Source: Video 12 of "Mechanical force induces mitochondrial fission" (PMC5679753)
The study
The authors ask how mitochondria in cultured mammalian cells respond to mechanical stimulation, using motile intracellular bacteria, an atomic force microscope tip, or growth on uneven surfaces (pieces of vinyl record, with grooves and flat ledges).

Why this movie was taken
It is part of a test of whether the endoplasmic reticulum (ER) matters for this response. Live human U2OS KERMIT cells, stably expressing mtBFP (mitochondrial matrix) and Sec61β-GFP (ER), were seeded on vinyl record and transfected to overexpress CLIMP-63, a protein that stabilises ER sheets. Left panel: merge, apparently mitochondria red and ER green (yellow where they overlap); right panel: apparently mitochondria alone, dark on white. The colour key is not stated. The file holds more than one clip; a blue dashed line at the start of each marks the groove edge. Arrowheads were added by the authors. The clock, apparently min:s, is set separately for each clip and can be negative. The scale bar length is not stated for the video.

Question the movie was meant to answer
When CLIMP-63 is overexpressed, what happens over time to mitochondria near or across the groove edge, and what does the ER look like there?

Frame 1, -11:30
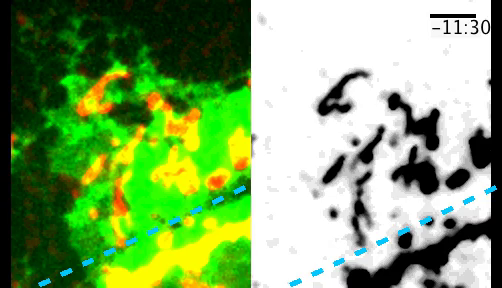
This U2OS cell lies across the edge of a vinyl groove, which probably bends its cytoplasm and the mitochondria running through it. Mitochondria form a network that balances fusion against fission. From other work, ER tubules wrap and narrow mitochondria at future division sites, and Drp1, recruited by receptors such as Mff, then completes the cut. CLIMP-63 spans the ER lumen and favours flat sheets over tubules; in other cells its overexpression expands the central ER and reduces peripheral tubules (PMC6742417). Overexpressing it here asks whether mitochondria at a mechanically stressed site can still constrict and divide when ER shape is shifted.

At this starting point, Sec61β shows ER filling the cytoplasm on both sides of the edge as a broad, nearly continuous expanse, consistent with sheets. Toward the thin cell margin it breaks into ragged patches and then a faint polygonal tubule mesh, so tubules are present from the start. Over a third of the ER area is saturated, which could hide more tubules inside, so sheet dominance is likely rather than proven. The mitochondria are already varied: short rods, branched clumps and a hooked one near the margin, with a thick, dense band just across the edge. One slender mitochondrion is beaded along its length and ends close to the edge, and small round ones sit at or beside it. These could be fission products or parts of mitochondria leaving the focal plane; a single frame shows no division.

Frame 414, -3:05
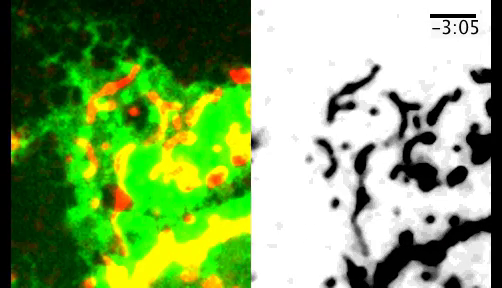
The mitochondria are still remodelling in both directions despite CLIMP-63 overexpression. (Negative stamps here count seconds upward within each minute, so -3:05 lies 2 min 55 s before zero.) Near the cell margin, a tubule thinned and separated from a compact mitochondrion by about -8:26. The two touched again from about -6:32 as the compact one drew out an arm. Between -4:09 and -4:17, one 8 s step, the complex came apart into a rod, a small fragment and a round body, which by now meets the arm of the clump below. So abrupt a three-way split means either division at two necks or abutting organelles drawing apart; overlap in depth can mimic both joining and splitting.

The beaded mitochondrion near the edge looked joined, broken and joined again to the rod above it. It is now swollen segments linked by thin threads, so it is constricted but not clearly cut; pulling by motors or bending at the edge could also thin it.

Sec61β still shows broad ER inside and the polygonal tubule network at the margin, now crisper. CLIMP-63 has therefore not eliminated tubules, and some could still contact mitochondria.

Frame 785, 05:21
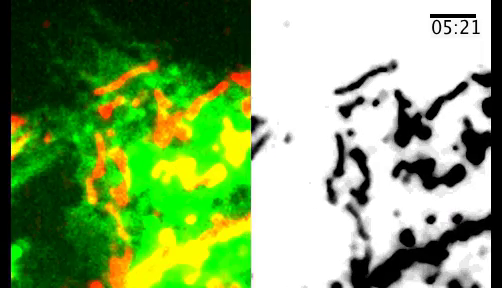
A mitochondrial tubule near the groove edge divides with CLIMP-63 overexpressed, so the extra sheet-stabiliser does not abolish fission here. From about -3:21 the dense band sends out a short process that swells at its tip. It stays joined by a thin stalk until -1:45, and 8 s later, at -1:53 (7 s before zero, because negative stamps count seconds upward), the tip is a free rod and the authors' arrowhead changes. The rod then moves along the margin by 00:25 and curls against a small round mitochondrion, the two looking like one body by 3:37. A thin tubule that protrudes and then disconnects resembles the tail-autotomy fission that pulling force promotes in other cells (PMC10998583), though no force or Drp1 is reported here.

The beaded mitochondrion shows that constriction need not end in division: its two swellings merge into one body by about 2:33, while its lower thread separates by 3:37 and stays apart, its far end touching the dense band. The forked rod also sheds its arm by -1:53. Fusion probably continues in parallel, because the compact mitochondrion joins the inner clump early and stays joined, while the curved piece shifts from that clump to the branched rod.

ER tubules persist at the margin until 3:53, available for wrapping, though no wrapping is resolved. Their later blurring could be defocus or margin movement.

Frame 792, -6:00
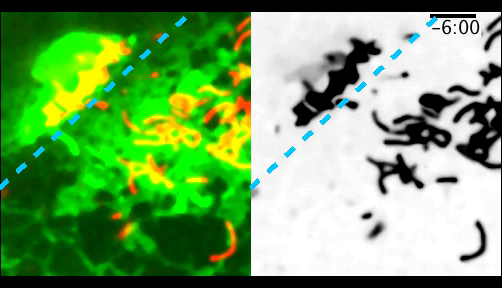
A second region, probably another cell, now begins its own sequence, so its differences from the last frame are not changes over time. Sec61β again shows mixed ER: dense, sheet-like patches fill the cytoplasm beside the groove edge, while a fainter polygonal tubule network spreads through the thinner periphery. This supports the earlier reading that CLIMP-63 overexpression shifts ER toward sheets without removing tubules.

Mitochondria at the edge sit in a thick, compact mass within bright ER on the far side, with a short rod at its flank lying on the edge itself. Crowding or cell thickness there could hide separate organelles. On the near side, mitochondria form branched, looped clusters, so fusion has probably kept much of this network connected, although overlap can imitate junctions. Smaller separate ones, including a curved one, lie farther out where the ER is sparser. Whether the edge rod is a division product cannot be told from this starting point.

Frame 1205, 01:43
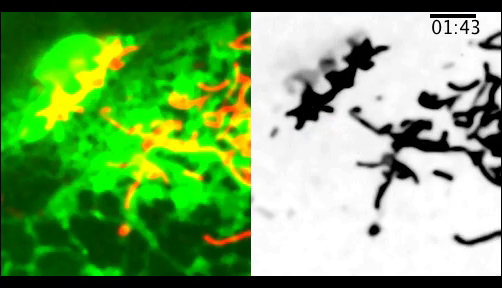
The mitochondria first bridge the groove edge and are then cut there, so this cell again supports division with CLIMP-63 overexpressed. The edge rod, joined to the dense mass, has sent a thin tubule to the near-side network by -3:51. The tubule lets go, sways, reattaches within the last minute before zero and straightens. The neck between rod and mass meanwhile narrows, and it disappears between -1:51 and -1:59, within 8 s and just before zero (negative stamps count seconds upward). The authors' arrowhead changes at that moment. The rod's swollen end now belongs to the near-side cluster, and by 01:43 the gap is wider and the tip is hooked.

Part of the edge mitochondrion has therefore probably passed to the other network by fusion plus fission. Such thin extensions are typically pulled out by kinesin along microtubules, and in other cells pulling force on them promotes Drp1- and Mff-dependent division (PMC10998583). The straightening before the cut fits that, but neither force nor Drp1 was imaged, and release of a tight, unfused contact would look similar.

The central cluster also links to the branched clump below, probably by fusion. Sec61β still marks sheet-like patches and peripheral tubules; the cut lies in the dimmer, meshy ER strip along the edge, and no wrapping is resolved.

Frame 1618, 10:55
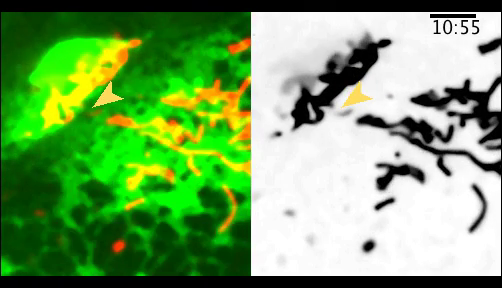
The mitochondria divide and fuse on both sides of the edge with CLIMP-63 overexpressed, and the dense mass now sheds a piece into the gap. At about 8:55 the mass draws out a faint, thin spike toward the near side. It stays connected until 10:31, and by 10:39 its end is a small, dim fragment alone in the gap, where the authors' arrowhead changes. The signal is weak, but the fragment remains visible after the cut, which argues against simple defocus. The near-side tip had sent its own faint process toward the mass from about 7:11 but withdrew it by 8:55, so the fragment does not come from there. The hooked tip itself separated from its cluster by 3:11 and rejoined by 4:47, so that break was reversible or only apparent.

Away from the edge, the lower clump sheds its downward arm between 3:11 and 4:47, and the rod stays separate. By 6:15 the clump has also lost its link to the central cluster. Drp1-driven fission probably made these cuts, though depth could hide a thin thread. Fusion balances this: a free rod beside the clump joins the long tubule by 9:19 and remains attached.

Sec61β still marks dense patches and peripheral tubules, with a dimmer mesh in the edge gap; ER involvement there stays unresolved.

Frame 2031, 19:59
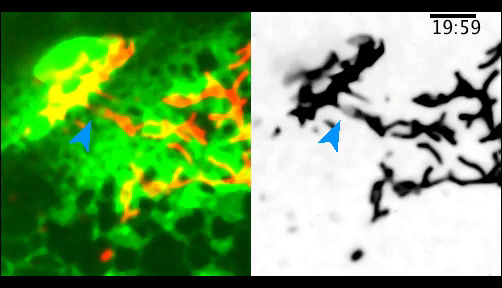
The near-side network takes up the piece shed by the dense mass, and the mitochondria then rebuild contact across the groove edge while CLIMP-63 stays overexpressed. The dim fragment drifts toward the near-side tip, is still separate at 12:23, and is continuous with it by 12:31. Cut from one side and apparently fused on the other, it has probably carried membrane and matrix across the edge. The tip curls, and by 15:27 a thin tubule spans the gap to the dense mass. The mass sends out its own spike beside the bridge from about 15:51. The bridge thickens and still reaches the mass at 19:59, where the authors place a new arrowhead. Motor-driven extension followed by fusion probably explains this, but the junction is faint, and without matrix mixing it could be touch only.

Away from the edge, division continues: the long tubule breaks by 13:51, and the central cluster's lower arm comes free by 19:59. Joining then appears to dominate lower down, as tubules link up with the lower clump by 18:31 and its shed rod rejoins.

Sec61β keeps a fine ER mesh in the gap, dimmer than the dense patches, so ER is available at the edge, though wrapping remains unresolved.

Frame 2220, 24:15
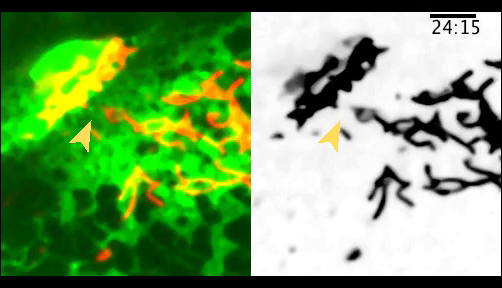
The rebuilt bridge across the groove edge fails again, so this site divides or loses contact repeatedly with CLIMP-63 overexpressed. The near-side tubule reaches the dense mass until about 22:15; 8 s later, by about 22:23, a gap is open and the authors' arrowhead changes. The near-side end rounds into a pale bulb but withdraws only slightly, about a tenth of the scale bar by 24:15, and the mass's neighbouring spike shortens. With no rapid snap-back, the bridge was probably not under strong tension when it parted. Drp1-driven fission probably cut it, but release of a tethered, unfused contact would look similar.

Away from the edge, the lower clump parts from the long tubule by 22:07. The freed tubule end curls back and appears to join itself as a loop by 23:35. The free rod beneath the central cluster approaches and appears to fuse with it by 24:15, so joining still offsets division.

Sec61β keeps its dense patches and fine mesh, including mesh in the gap, so ER could assist constriction there, but no wrapping is resolved.

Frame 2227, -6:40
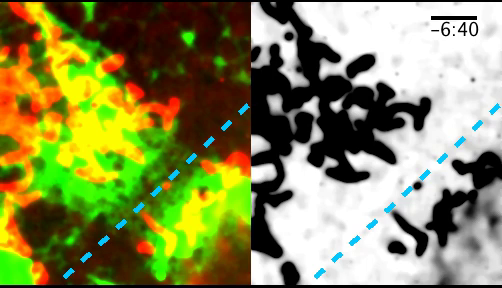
A third region, probably another cell, starts its own sequence here, so differences from the last frame are not changes over time. Few mitochondria lie on the groove edge itself. A small round one sits on it, and a rod tapers to a thin tip there, with a short, rounded neighbour beside its thicker end. Division could have made the small ones and pulling could have drawn out the tip, but a starting frame shows neither.

Away from the edge, mitochondria pack into a thick, branched mass on one side and a smaller cluster on the other, where blurred signal suggests some lie out of focus. Saturation and overlap probably exaggerate how connected they are.

Sec61β marks dense, sheet-like ER beneath both groups, as expected with CLIMP-63 overexpressed, joined by a fainter mesh across the edge. Cytoplasm therefore probably continues over it, and non-sheet ER remains near the edge mitochondria, although two abutting cells are not excluded.

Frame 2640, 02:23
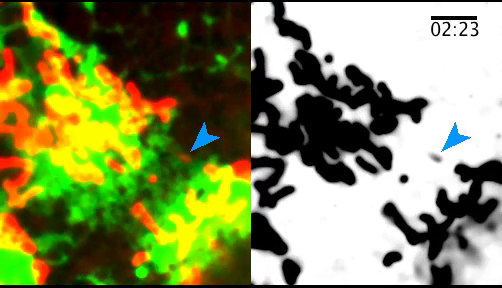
Mitochondria at the groove edge both fuse and divide here, so a third region supports fission with CLIMP-63 overexpressed. (Negative stamps count seconds upward within each minute.) The near-side mass pushes out a tubule that meets the edge rod end to end at -4:56 and stays continuous with it for about 20 s. By -3:20 the tubule has broken behind its tip, and the tip stays on the edge rod, lengthening it. Material has thus probably crossed the edge by fusion followed by fission, which supports one cell spanning it. The lengthened rod narrows near the junction from -2:47 to -1:19 and again around 00:47 to 1:21, yet recovers both times, then shortens into a swollen-ended rod and joins the far-side cluster.

A far-side mitochondrion draws out a tapered spike toward the edge by -3:44. Its tip thins away from the body and is separate by about -1:35, less than half a minute before zero, where the authors' arrowhead changes. The dim fragment stays in place to 02:23 while the body rounds up. This resembles tail-autotomy fission in other cells (PMC10998583); motor pulling and Drp1 are probable but not imaged.

The small round mitochondrion stays alone, and in the near-side mass an upper tubule breaks away while other parts merge. Some ER beneath that mass now resolves as fine mesh, through remodelling or better focus. The edge cuts lie in dim, meshy ER; wrapping is unresolved.

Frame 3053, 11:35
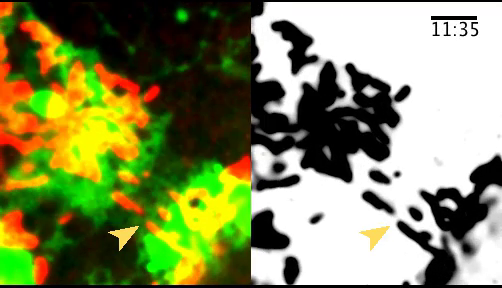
Mitochondria at and beside the edge now divide at three places with CLIMP-63 overexpressed. The dim fragment shed earlier stretches and splits into two dots at about 3:19, where the authors' arrowhead changes; both fade by about 4:10, so only the split, not their fate, is clear. The far-side mitochondrion that shed it pinches off its rounded end, narrow by 3:19 and a free short rod by about 4:47.

The edge rod narrows near its near-side tip by 05:27 and loses it at 06:55 to 07:03, but this cut reverses: the tip piece abuts the rod again, looks fully continuous with it from about 9:26 to 9:43, and is cut off again by 9:51. From about 10:37 it is joined instead to a near-side rod. Drp1-driven fission followed by fusion would pass matrix across the groove edge, although tight touching or depth overlap could look similar.

The near-side mass also divides: its outward spike thins by 06:55 and is a free rod by 07:27, touching the mass again briefly near 10:06. The free rod beneath the mass touches it at 09:59 and is separate again by 10:37.

Sec61β marks a rounded, bright body within the mass, while mesh across the edge persists but blurs late. The edge-rod cut lies in the dim, meshy strip between the dense patches; no wrapping is resolved.

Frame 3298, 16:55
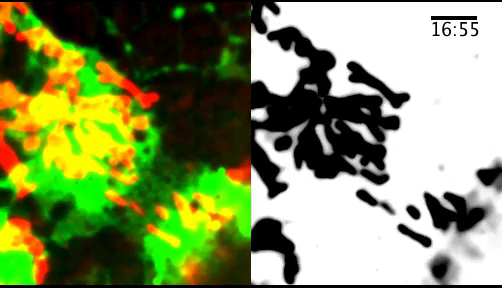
The edge rod keeps its lasting break from the near side and now appears to lose its other connection too. It joins the far-side cluster until about 13:19, then stands free with blunt ends from 15:11. Drp1-driven fission probably released it, although the cluster around the site is blurring, so a defocused link could remain. The cut-off tip piece stays linked to its near-side rod through a neck that thins almost to a gap at 13:08 to 13:19, recovers from 14:15 and is narrow again at 16:55. Whether these two share matrix or only touch is therefore unsettled.

The small round mitochondrion, alone at the edge since the start of this region, joins the near-side network: it touches a branch at 15:39, narrows from it, and is continuous with it from 16:27. The near-side mass otherwise both fuses and divides. The free outer rod joins a branch by 12:31, and by 16:55 that branch has separated as a longer rod. The detached upper tubule rejoins by 14:15, so overall the network is exchanging parts rather than simply fragmenting.

Sec61β brightens beneath the mass from 14:15, probably through a focus shift, and ER mesh still spans the edge. Wrapping remains unresolved.

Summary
Mitochondria in these U2OS cells form networks that balance fusion against fission. In other work, ER tubules constrict division sites and Drp1 completes the cut. CLIMP-63 overexpression is meant to shift ER toward sheets.

In all three regions, mitochondria kept exchanging parts. (Negative stamps count seconds upward within each minute, so -1:53 is 7 s before zero.) In the first, a process from the dense band by the groove edge lost its tip between -1:45 and -1:53, while a beaded mitochondrion partly merged by 2:33 and separated lower down by 3:37. In the second, a tubule at the edge was cut from the dense mass just before 00:00; the mass shed a fragment at 10:39 that joined the near-side network by 12:31; and a bridge formed at 15:27 and parted at about 22:23. In the third, a near-side tubule joined the edge rod at -4:56 and broke by -3:20, leaving its tip behind; a far-side spike lost its tip by about -1:35; that fragment split at 3:19; and the edge rod lost its tip at 7:03, regained it at 9:26 to 9:43 and lost it again by 9:51. Division and joining also continued away from the edge. Sec61β showed dense, sheet-like patches together with mesh or tubules throughout. Drp1 probably made most cuts, but it was not imaged.

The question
The movie answers partly. With CLIMP-63 overexpressed, mitochondria at or near the groove edge still narrow and separate; the authors' arrowheads mark seven such events, each separating within about 8 to 30 s. Some separations reverse, notably the edge rod's (7:03, 9:26, 9:51). ER looks mixed: broad, sheet-like patches near mitochondria (-11:30, -6:00, -6:40), with finer mesh at the margin or across the edge in the same frames. In the second and third regions the edge cuts fall in dim, meshy ER between the bright patches, although thin cytoplasm at the edge could dim it. Excess CLIMP-63 therefore does not prevent apparent fission. The movie cannot show whether ER is dispensable, because tubular or mesh-like ER remains, as expected from work in which CLIMP-63 reduces rather than removes peripheral tubules (PMC6742417). Nor can it show whether the edge raises fission, because it holds no rate comparison or matched control. The authors' Video 10 shows fission at a vinyl edge without this overexpression, but rates were not compared here.

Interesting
1. Mitochondria appear to hand pieces across the edge by fusing on one side and dividing on the other (second region just before 00:00, and 10:39 then 12:31; third region -4:56 then -3:20). The breaks and joins are fairly certain; true matrix fusion is not. Thin tails that pull out and then disconnect resemble force-driven tail-autotomy fission (PMC10998583), but the second region's broken bridge barely withdrew after 22:23, so strong tension there is unlikely. Photoactivating matrix GFP on one side would test mixing, and depolymerising microtubules would test pulling.

2. Some constrictions did not end in a lasting cut: the beaded mitochondrion's swellings merged by 2:33, and the edge rod's narrowings at -2:47 and 00:47 recovered. Constriction may be reversible before Drp1 commits. I am moderately sure of the shape changes, less so of the cause. Imaging Drp1 and an inner-membrane marker together would test this.

3. Sec61β formed smooth, rounded bright bodies beside or within mitochondrial masses (-6:00 to 19:59; 11:35). These could be stacked ER sheets that crowd mitochondria, but similar round bodies appear in the authors' ATL1-K80A cells (Video 13), so they may reflect overexpression or cell rounding rather than CLIMP-63. Electron microscopy, with each protein's expression graded, would distinguish these.

